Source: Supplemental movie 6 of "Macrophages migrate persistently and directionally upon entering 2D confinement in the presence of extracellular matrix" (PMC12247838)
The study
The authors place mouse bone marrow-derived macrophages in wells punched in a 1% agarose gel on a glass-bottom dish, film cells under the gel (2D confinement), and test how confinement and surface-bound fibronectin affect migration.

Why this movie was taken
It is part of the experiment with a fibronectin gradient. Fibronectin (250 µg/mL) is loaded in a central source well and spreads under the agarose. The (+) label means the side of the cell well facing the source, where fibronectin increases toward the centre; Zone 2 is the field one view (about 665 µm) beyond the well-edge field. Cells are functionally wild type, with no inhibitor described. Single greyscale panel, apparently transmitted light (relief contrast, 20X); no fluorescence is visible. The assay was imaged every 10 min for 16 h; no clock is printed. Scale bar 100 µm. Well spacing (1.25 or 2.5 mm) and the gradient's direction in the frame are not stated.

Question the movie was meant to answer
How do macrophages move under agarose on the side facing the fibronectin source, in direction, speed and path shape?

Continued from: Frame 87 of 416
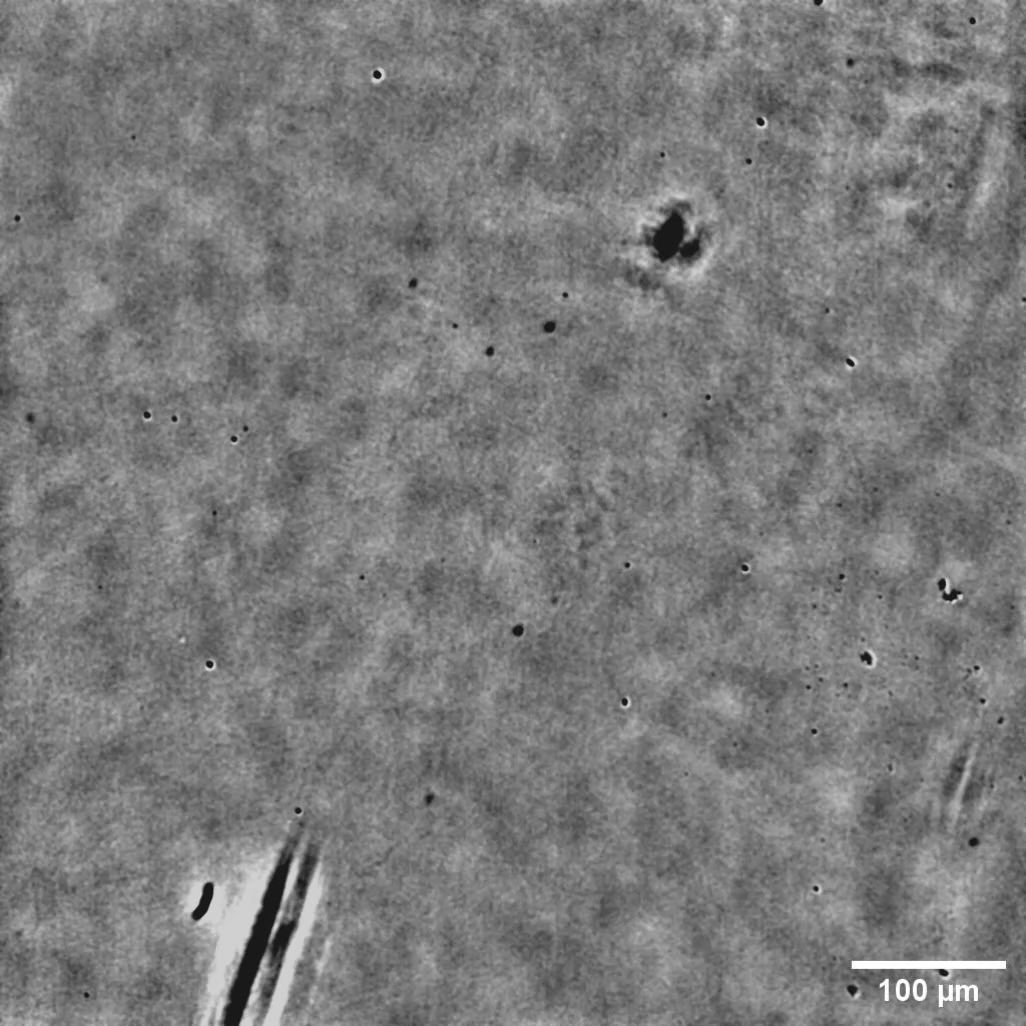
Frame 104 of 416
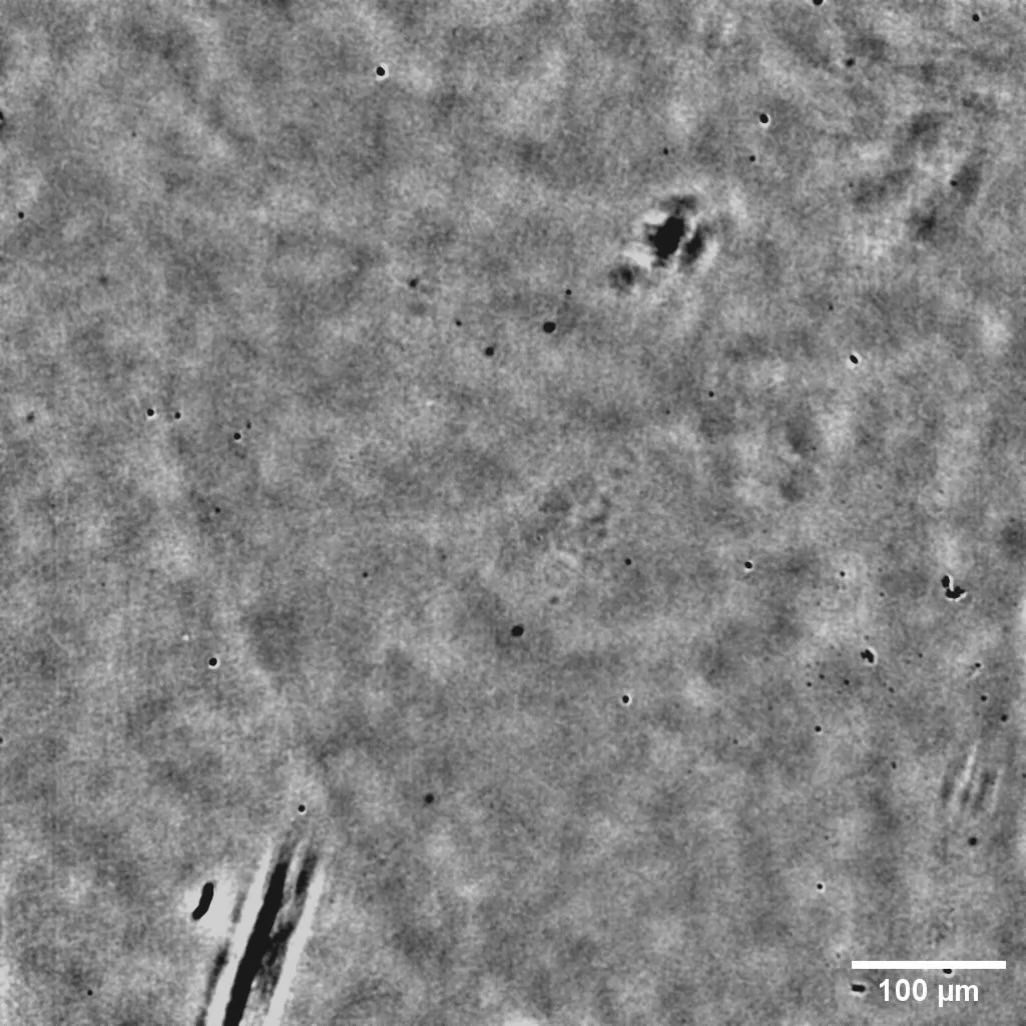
The macrophages still have not demonstrably reached this region, so the response to fibronectin remains unmeasured. The patch near the middle is the one candidate that persists: its grainy texture becomes slightly clearer, and a faint pale ring about 20 µm across is now visible beside it. That is a plausible size for a cell body or vacuole, but the ring is seen only at the end, and the patch neither advances nor shows a lamellipodium or retracting rear. A thin, stalled macrophage is possible, though background mottling remains at least as likely.

The blurred body again has a dark spot on its flank, and a darker line has formed on the crease's other side. Since the start the blurred body has shifted about 16 µm with the more rigid group of specks, so it belongs to the sample. The other group has slid about 2 µm further toward the side that was banded earlier, nearly 14 µm in all. Slow slip of the gel therefore remains likely, but nothing here shows that it changes the confinement.

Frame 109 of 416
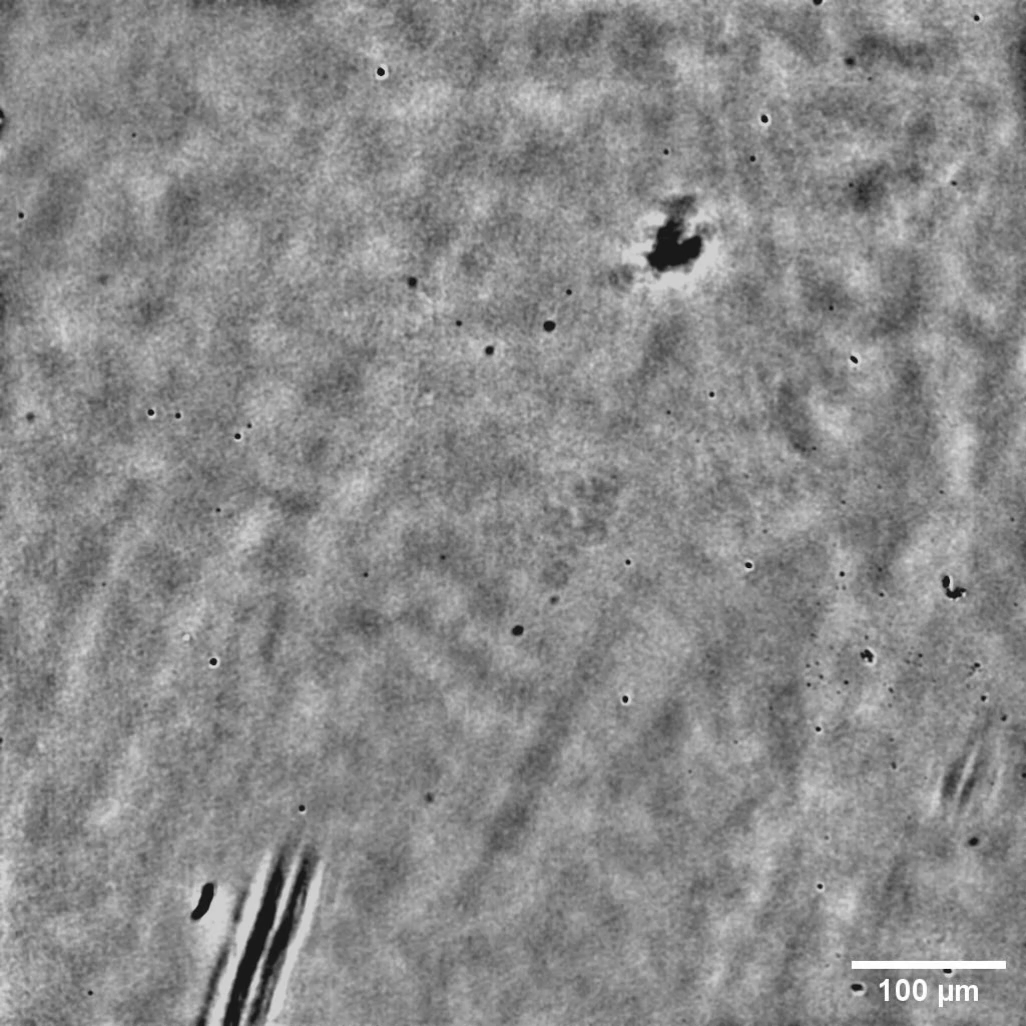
The macrophages still have not demonstrably reached this region, about 4 h 10 min into the assay, and the one persistent candidate is now weaker. The patch near the middle has faded to faint grain, and its pale ring is gone. No cell body, lamellipodium or retracting rear accounts for the loss, so I would no longer favour a stalled cell; background or a focus effect fits better.

Broad parallel bands have returned across much of the field, roughly aligned with the crease, while the blurred body and the crease's second band changed shape. All of this happens within a single 10-min step in which the specks barely moved, but some sharpened as others faded, so a focus change probably contributes; renewed gel strain remains possible. Either could produce this appearance without cell migration.

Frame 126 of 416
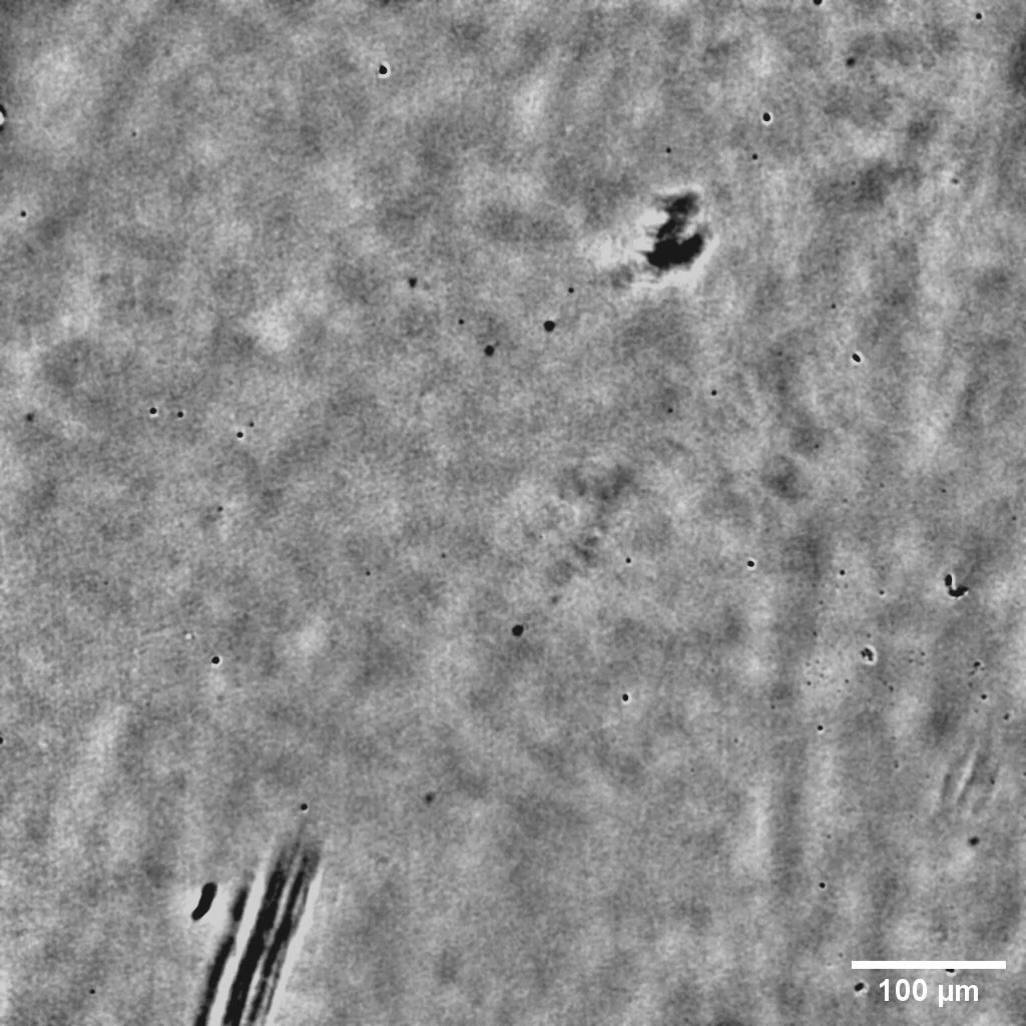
The macrophages still have not demonstrably reached this region, so their response to fibronectin remains unmeasured. This is nearly 5 h into the assay, and the lag continues.

The grainy patch near the middle, which I had almost dismissed, has darkened again in the same place. A crawling macrophage would extend a lamellipodium, move its body and pull in its rear. This patch instead fades and returns without advancing, which fits a fixed feature in the gel or light path better. Between it and the near side of the field, a soft streak about 40 µm long broke into separate dark spots. Without a nucleus or cell border, that is not evidence of division or migration.

The broad bands weakened on one side and, on the other, no longer run parallel to the crease, although the crease kept its direction and its side line darkened. That weakens my suggestion of one shared strain across the agarose, so any effect on confinement remains a guess.

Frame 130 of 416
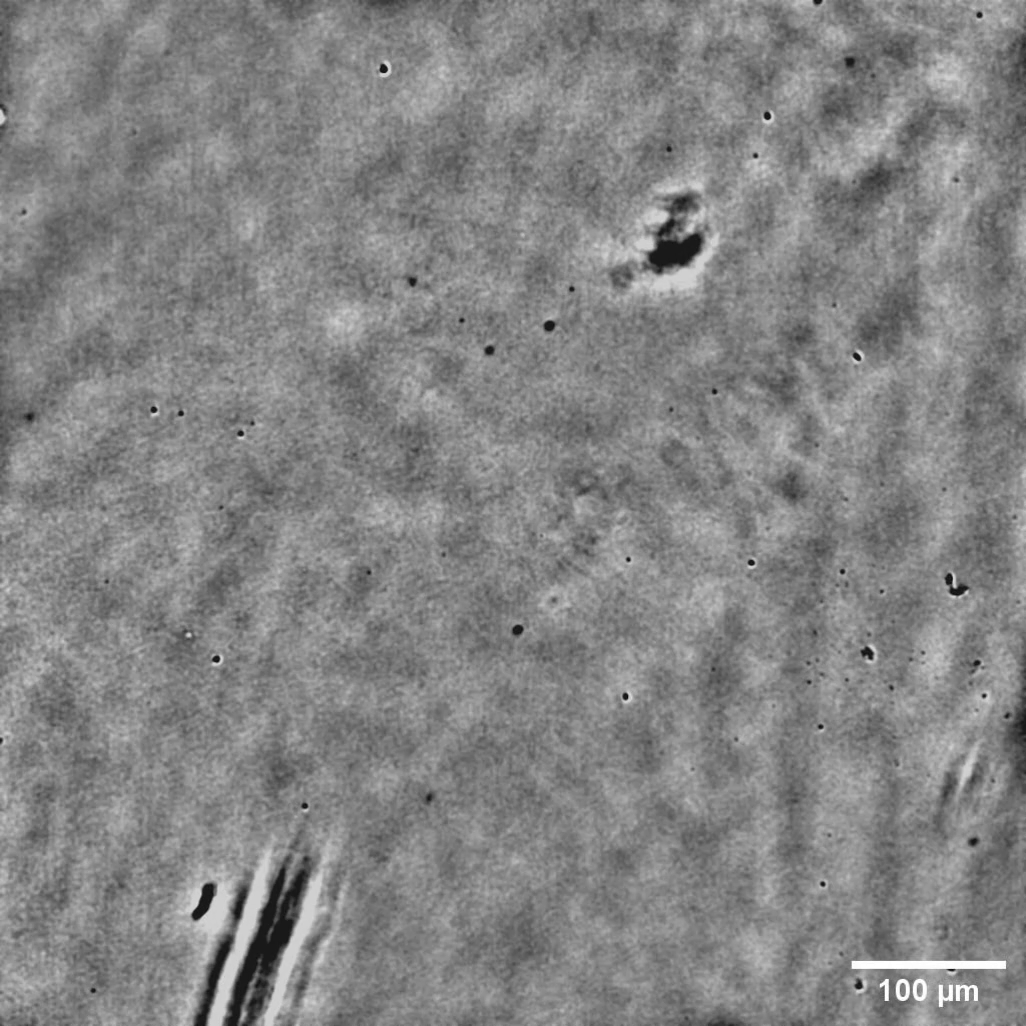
The macrophages have still not demonstrably reached this region. This interval is a single 10-min step. Macrophages typically crawl at about a micrometre per minute or less, so one would advance roughly 10 µm at most. The mottling instead rearranges across the whole field at once, while the specks shift less than 1 µm, which points to gel, fluid or focus rather than migration. The grainy patch near the middle has faded again without a cell body leaving it, as expected if it is not a cell.

The crease gained fainter lines on one flank as the small streak cluster far across the field, lying at a similar angle, became more distinct. A shared focus change or gel strain could do both, so I may have discounted strain too strongly. A soft dark area has appeared at the field edge beside that cluster; it has no lamellipodium or defined border, so only sustained inward travel would make it a candidate cell.

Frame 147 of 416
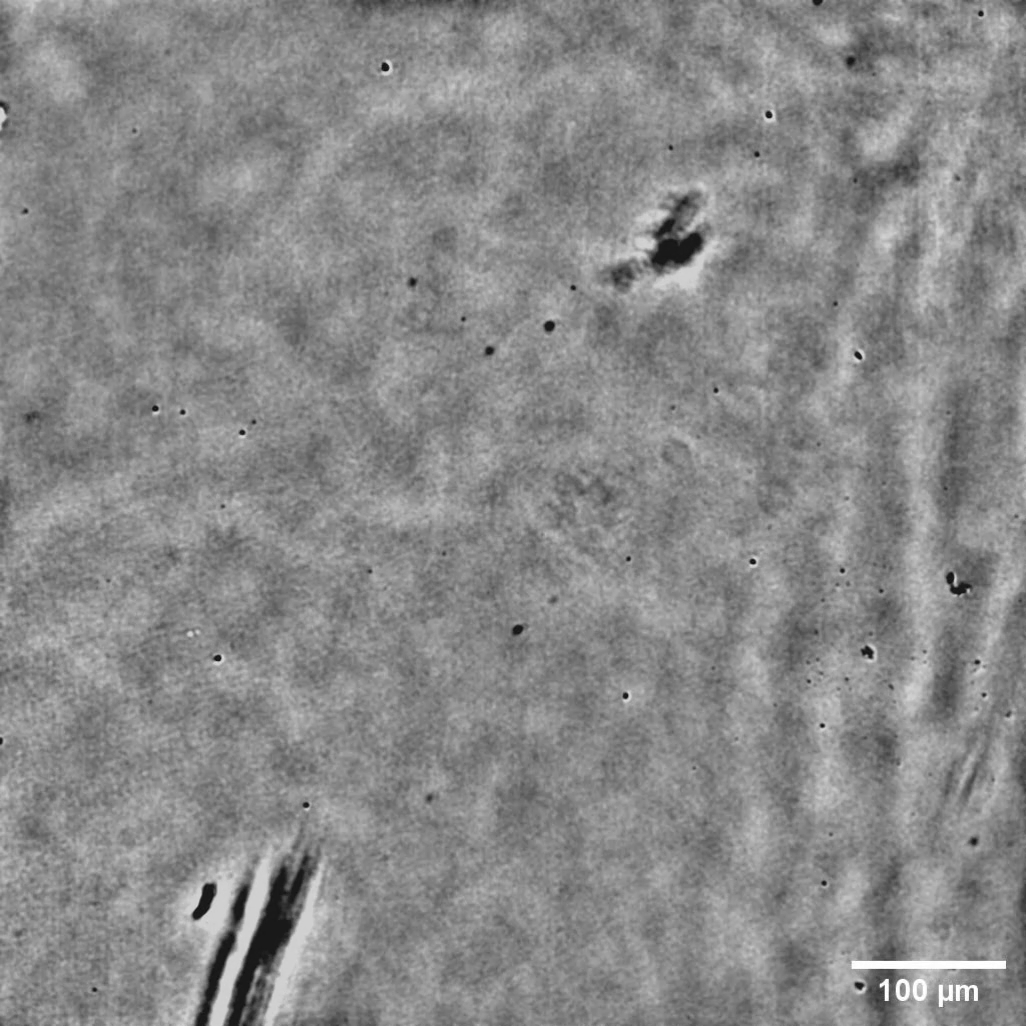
The macrophages have still not demonstrably reached this region, about 5 h 40 min in, so fibronectin guidance remains untested. The soft dark area I flagged at the field edge faded over the interval without moving inward, so it fails the test I set for a candidate cell. The grainy patch near the middle is clearer again in its old place, and a faint rounded outline about 20 µm across beside it also stays put. Cell size alone does not make that outline a macrophage without a protrusion or displacement.

What builds progressively is a set of long bands on the side with the streak cluster, the strongest running well over 200 µm past specks that shift only 1-2 µm. The crease's outer flank lines meanwhile merge into one pale border. Because the bands strengthen mainly on one side, local gel strain or fluid above the gel is somewhat more likely than a uniform focus change. Whether this alters the cells' confinement is unknown.

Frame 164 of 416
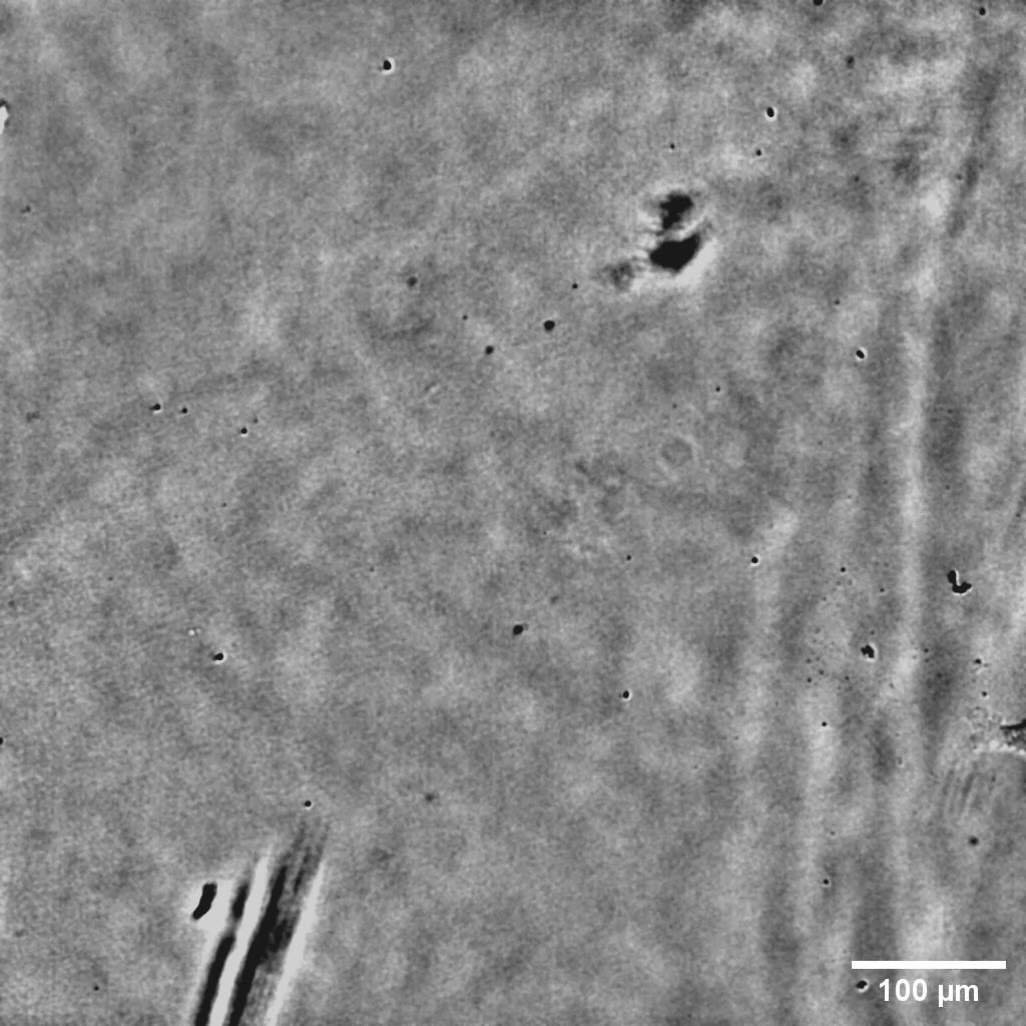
The first credible macrophage is now reaching this region, entering beside the streak cluster at the field edge. A small, sharply rimmed loop appears there, becomes less distinct, then gives way to a broader curved front, and finally to a dark body at the edge with a pale border and fine granular or vesicle-like texture reaching about 30-40 µm inward. That sequence fits a confined cell spreading a thin lamellipodium ahead of its thicker body, probably by actin polymerisation. Unlike the earlier mottling, it has a crisp border and changes independently of the specks.

The streaks, present long before, rearrange as the front reaches them; the cell may be deforming the gel or overlapping them. Most of the cell remains outside the field, so I cannot yet tell protrusion from whole-cell migration.

Entry here suggests that the cell well lies on this side, but one partial cell cannot show fibronectin guidance. The faint ring near the middle still has not moved.

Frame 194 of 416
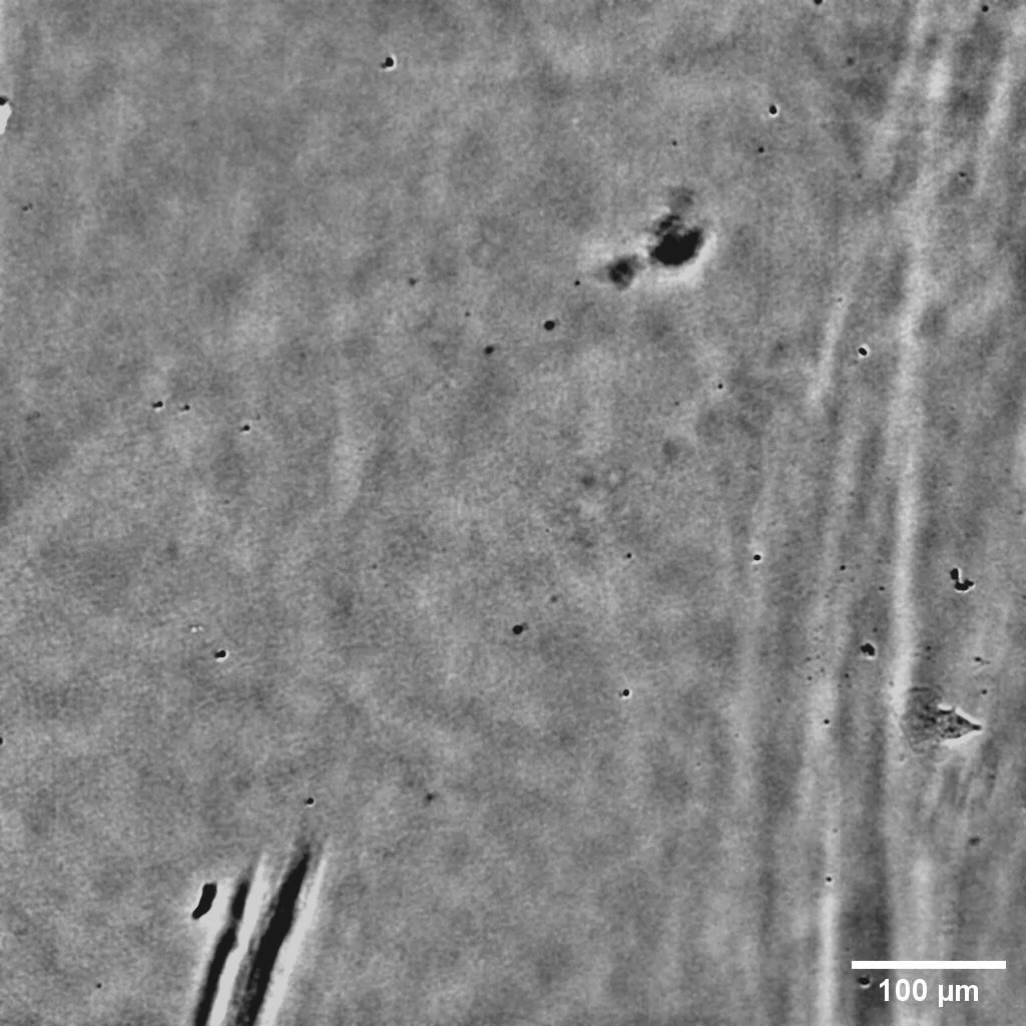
The first macrophage has now moved its whole body into the region, confirming migration rather than just a protrusion. Its front advances in steps with pauses between them, while the rear comes into view and follows. The front gains about 45 µm in 70 min, roughly 0.65 µm/min on average.

The cell is polarised, with a broad, grainy fan in front and a tapered, bright-edged tail, about 50 µm long in all. Lamellipodial actin assembly probably drives the fan, and myosin contraction probably helps pull in the tail, but neither is labelled. The pauses suggest that spreading and rear release alternate.

The path is nearly straight, and the fan has just reached the strongest of the long bands; the cell has not followed the bands as guiding tracks. Its inward heading fits movement away from a well on the entry side, but dispersal alone could produce it, so one cell cannot demonstrate fibronectin guidance.

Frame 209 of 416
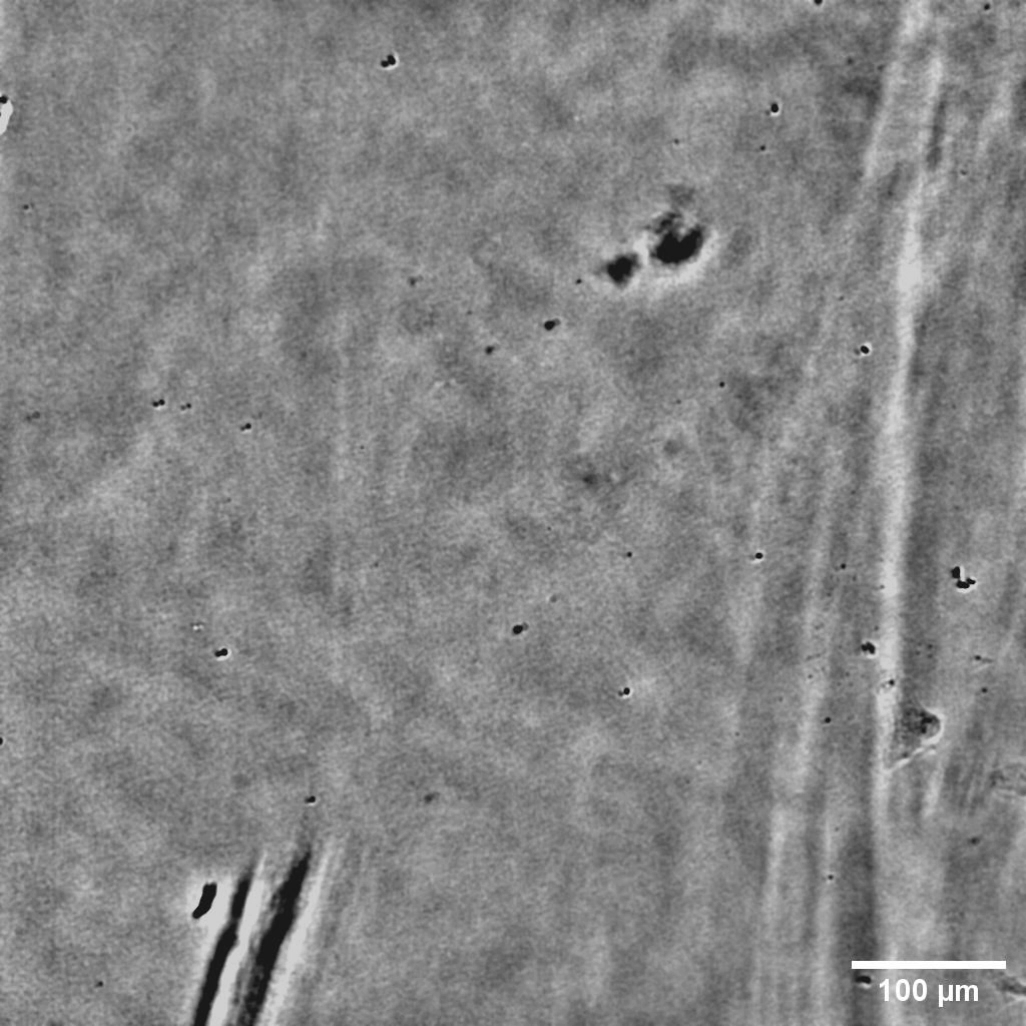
The first macrophage is now bringing up its rear while its front nearly stalls, and more cells appear to be arriving. Over 40 min, the tapered tail shortens and rounds up, its end moving inward about 25 µm. The front gains under 10 µm, so the body compacts to about 30 µm long. Myosin contraction with release of rear adhesions probably drives this.

The front remains active sideways: it leans to one flank, then broadens and ends with a pointed, bright-edged corner on the other. The cell may be probing for a new direction, with competing lamellipodia.

The cell stalls at the strongest band, and its front edge now lies along it. A local change in gel height could impede it, though a thin lamella may be hidden there.

A finely textured front enters from the same side near the streaks, and another grainy front appears farther along that side and has narrowed to a dark process by the end. Both support a cell source there but not yet fibronectin guidance.

